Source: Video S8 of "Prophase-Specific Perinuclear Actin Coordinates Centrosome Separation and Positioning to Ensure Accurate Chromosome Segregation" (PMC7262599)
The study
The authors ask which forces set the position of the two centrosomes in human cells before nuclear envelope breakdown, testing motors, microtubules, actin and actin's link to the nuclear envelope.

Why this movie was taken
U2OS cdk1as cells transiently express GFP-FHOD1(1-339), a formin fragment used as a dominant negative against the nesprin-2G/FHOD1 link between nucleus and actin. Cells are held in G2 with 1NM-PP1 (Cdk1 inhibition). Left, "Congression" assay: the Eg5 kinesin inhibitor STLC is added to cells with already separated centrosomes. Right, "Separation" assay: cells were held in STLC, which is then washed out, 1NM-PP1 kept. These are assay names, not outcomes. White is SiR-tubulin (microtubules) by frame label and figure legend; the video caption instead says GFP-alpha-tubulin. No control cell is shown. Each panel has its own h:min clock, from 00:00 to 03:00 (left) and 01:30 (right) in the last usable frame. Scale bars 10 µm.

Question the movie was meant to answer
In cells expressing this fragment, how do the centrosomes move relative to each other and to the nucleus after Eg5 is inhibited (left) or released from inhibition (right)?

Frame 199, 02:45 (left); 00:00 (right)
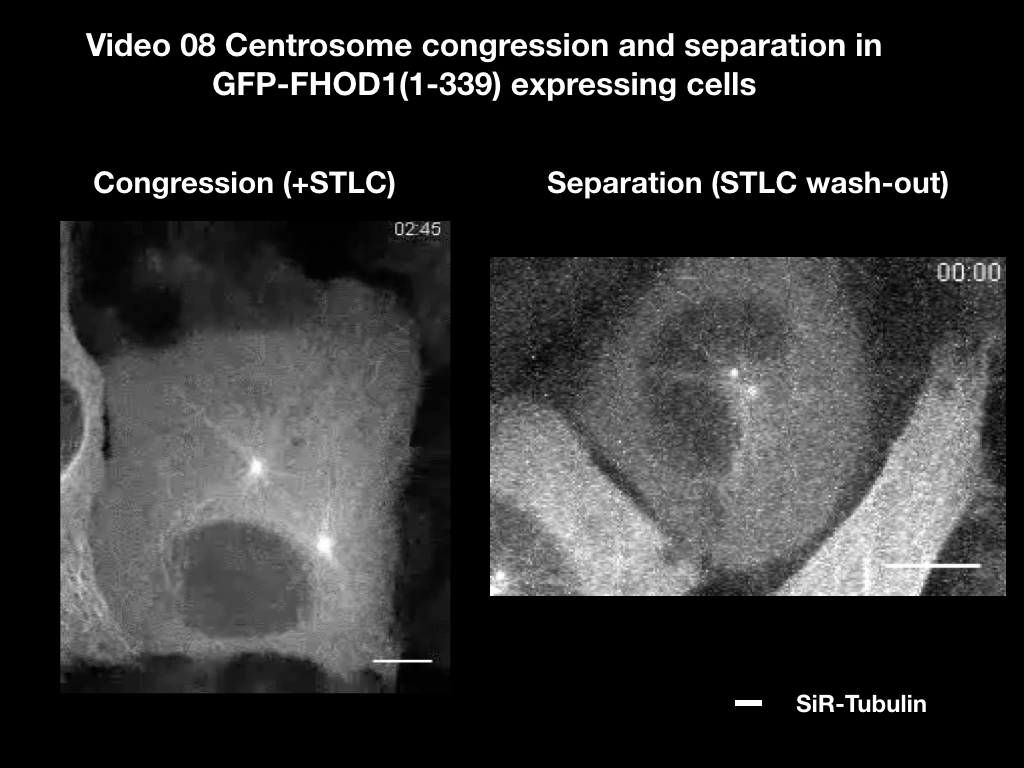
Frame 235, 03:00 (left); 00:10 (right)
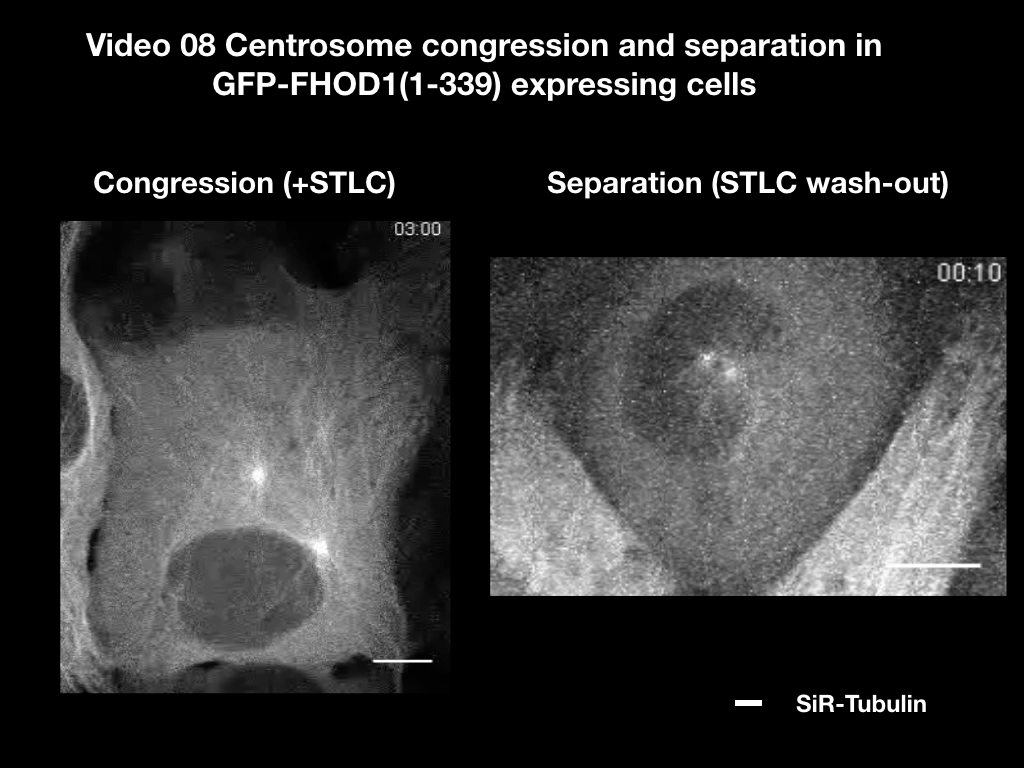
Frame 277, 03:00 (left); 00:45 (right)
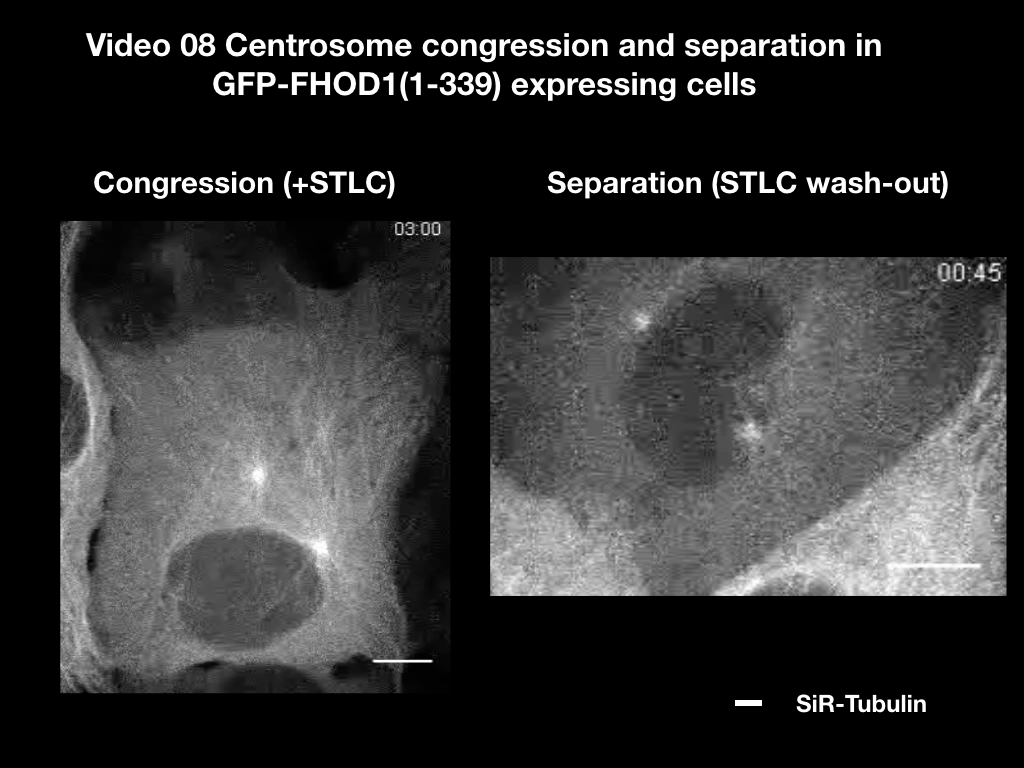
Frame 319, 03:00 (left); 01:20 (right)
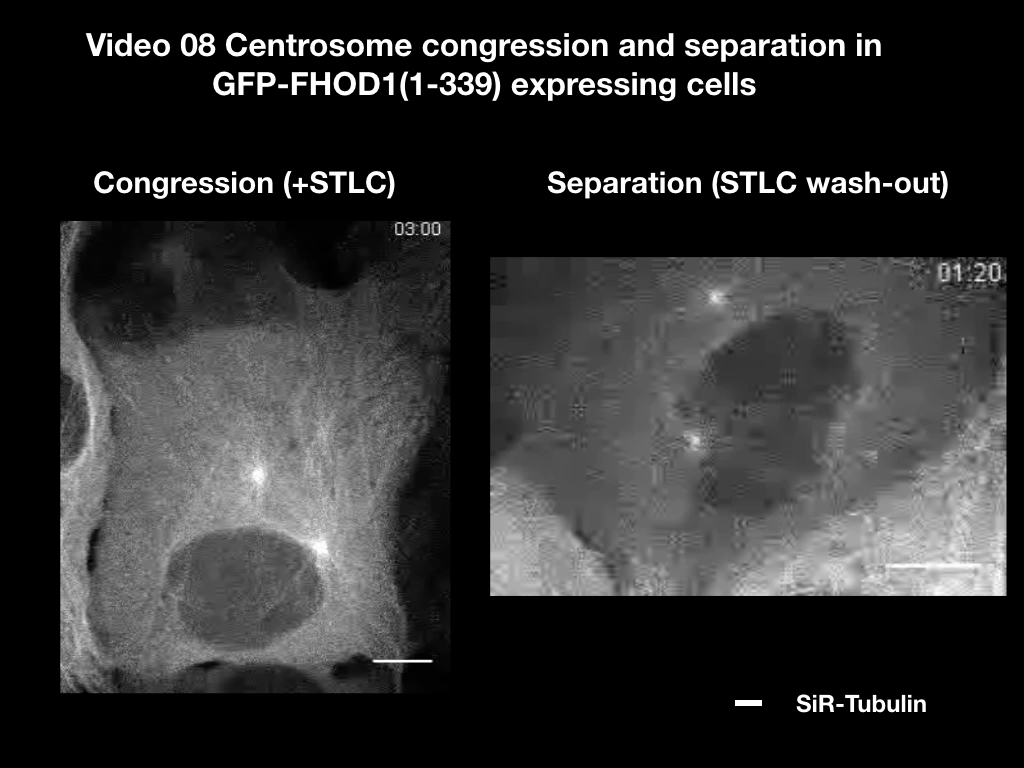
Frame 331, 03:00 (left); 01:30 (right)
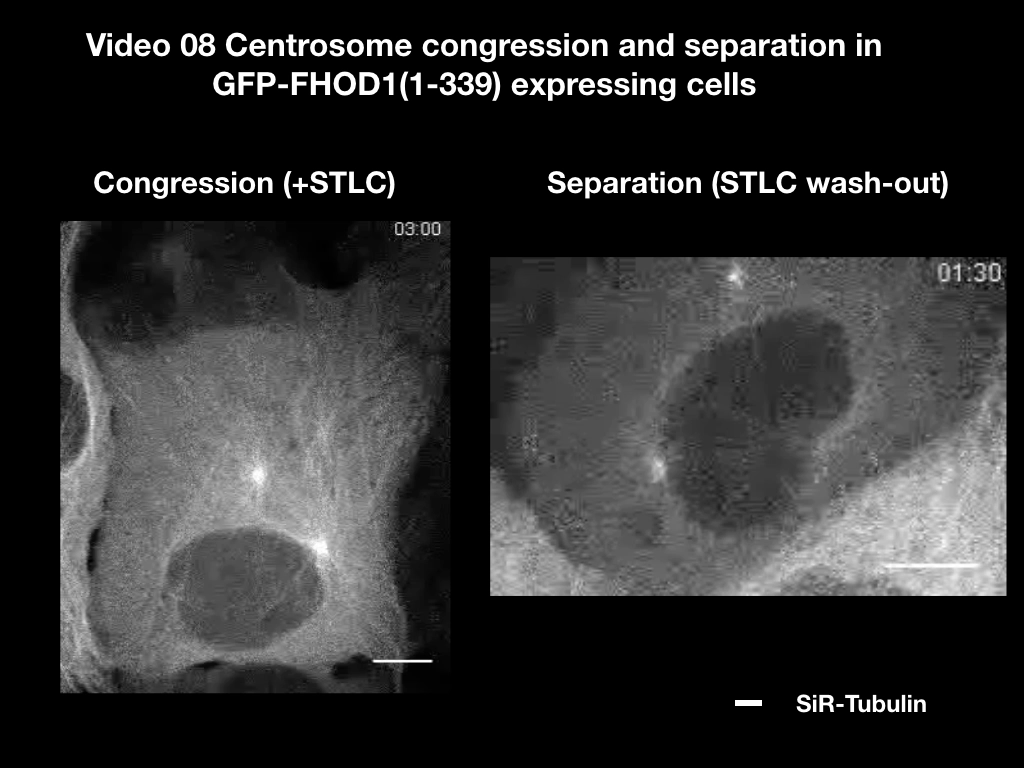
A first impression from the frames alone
The trailing centrosome sits in a nuclear notch, then crosses the nucleus as the notch becomes a band that later closes. Seen: after the leading centrosome has gone, the nucleus stays kidney-shaped with the trailing one at its concavity. By 01:10 that centrosome lies between two lobes, by 01:20 it reaches the opposite flank with a paler band behind it, and by 01:30 the band fades. Between 01:10 and 01:20 the nucleus stays nearly in place while the centrosome moves several µm, so the crossing is mainly centrosome movement. Inference: the deformation travels with or guides the centrosome, perhaps by aster-linked force in an envelope groove. Passage above or below an existing cleft is the main alternative.

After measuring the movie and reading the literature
Second centrosome crosses a notched nucleus late
In the one human cell filmed, the second of two centrosomes waits about 40 minutes in a dent of the nucleus and then moves across the nuclear outline in about 15 minutes; a pale cleft was already there when the movie starts and similar shapes occur in control cells, so the dent is probably not made by this crossing.

The mechanism is untested: there is one projected tubulin channel, one cell, and no envelope marker, depth or motor test.

After Eg5 release in this G2-arrested cell, the centrosomes part unevenly. One reaches the far nuclear edge by 00:25. The other stays at the concavity until about 01:05, then crosses. The crossing is real in projection: relative to the upper lobe it moves 3.6 and then 4.3 um in successive 5-min steps, 7.9 um in all, while that lobe shifts 0.2 and 1.2 um. The first reader was right that the centrosome does most of the moving from 01:10 to 01:20. For 01:05-01:10 this cannot be said, because the lobe moves as much as the centrosome. All this is 1 of 1 cell, about five heavily compressed images, and 0 of 5 other movies show such a late crossing.

The band does not begin with this crossing. At 00:00 the nucleus is already split by a pale streak with both centrosomes at its mouth. The claim that it opens and closes with the centrosome did not hold up: band contrast is 0.26 before, 0.28 at 01:20, 0.51 at 01:25 and 0.29 at 01:30, offset profiles are non-monotonic, and the 00:00 offset profile missed the visible band. The right concavity remains afterwards. In favour of reopening, no band spans the nucleus at 00:30-01:05.

The shape is not special to the FHOD1 fragment. By eye, 2 of 2 Video S2 control cells have a notch and 1 of 2 has lobes with asters on a bright band; 1 of 2 Video S1 cells is two-lobed. Centrosomes in S3 and S5 lie over the nucleus without splitting it, but in S6 a microtubule fan divides dark areas, so overlying microtubules alone might look like a band.

The simplest account is passage along the underside of an already creased nucleus. The authors state that centrosomes mostly lie underneath it and that movies are maximum projections. Aster-driven deepening stays possible; invaginations at G2-M are cited in PMC10791920.

Figure 6F prints the notch and end state, and 6G-H score end positions; notch, band and crossing are not described. What is left as new is small: in one cell the trailing centrosome leaves its place opposite the leader late, and the angle between them falls from about 160 to about 110 degrees. This agrees with the paper's conclusion that positioning is lost.

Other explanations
1. The aster opens or carries an envelope groove, by pushing or dynein pulling. About 20%. For: whole-width split absent at 00:30-01:05 and present at 01:10 with the centrosome in it; centrosome-mediated invaginations at G2-M are cited in PMC10791920. Against: band present at 00:00; band contrast beside or after the centrosome is no higher than before (0.26 before, 0.28 and 0.29 after) and non-monotonic; S3 and S5 centrosomes over nuclei make no visible split. Untested: envelope marker, motor inhibition.
2. Projection, focus, tilt and compression, or aster microtubules lying over an intact nucleus, make the band without a furrow. About 20%. For: lobes appear abruptly between two 5-min images where compression is heavy; in S6 a microtubule fan over the nucleus also divides dark areas. Against: the published 00:00 still shows split and notch; the concavity persists in many frames.
3. Nuclear drift mimics the crossing. Rejected for 01:10-01:20; not excluded for 01:05-01:10; rotation not measured.
4. FHOD1(1-339) causes the notch or band. Not supported: controls show similar shapes. Whether it causes the late crossing is untested (1 cell, no matched control).

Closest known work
Nearest: PMC10791920 (opened, passages): LINC-dependent centrosome positioning on the shortest nuclear axis in prophase; discusses that centrosomes may push and deform the nucleus and cites Georgatos 1997, Beaudouin 2002, Salina 2002, Turgay 2014 for centrosome-mediated envelope invaginations (these four not opened). Same: centrosome-linked nuclear deformation at G2-M. Differs: RPE-1, natural prophase, no second-centrosome crossing in the passages read.
PMC7262599 (source, opened): same cell, centrosomes under the nucleus, displaced end positions; does not describe notch, band or crossing.
PMC2850381 (opened, passages): dynein, kinesin-1 and Eg5 set centrosome-nucleus distance in G2; no notch or crossing in the passages read.
PMC7290758 (opened): no match for groove terms.
Left as new: only the timing and route of one late crossing by a trailing centrosome in one cell. Searches in checks returned no such report, but they cover titles and abstracts only.

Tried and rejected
Nuclear drift as the cause: rejected for 01:10-01:20 only. Band opening and closing: not supported by profiles (0.26 before, 0.28-0.51 after; offset lines non-monotonic and failing at 00:00). Nuclear area over time: thresholds leak with changing contrast. FHOD1-specific notch: not supported. 'Ends on the leader's side': withdrawn; about 110 deg apart. 'Centrosomes in all congression movies make no band': narrowed to S3 and S5, S6 ambiguous. Fig. 6F at 03:00 as independent later data: looks like movie 01:30. Control band contrast was judged by eye, not measured.

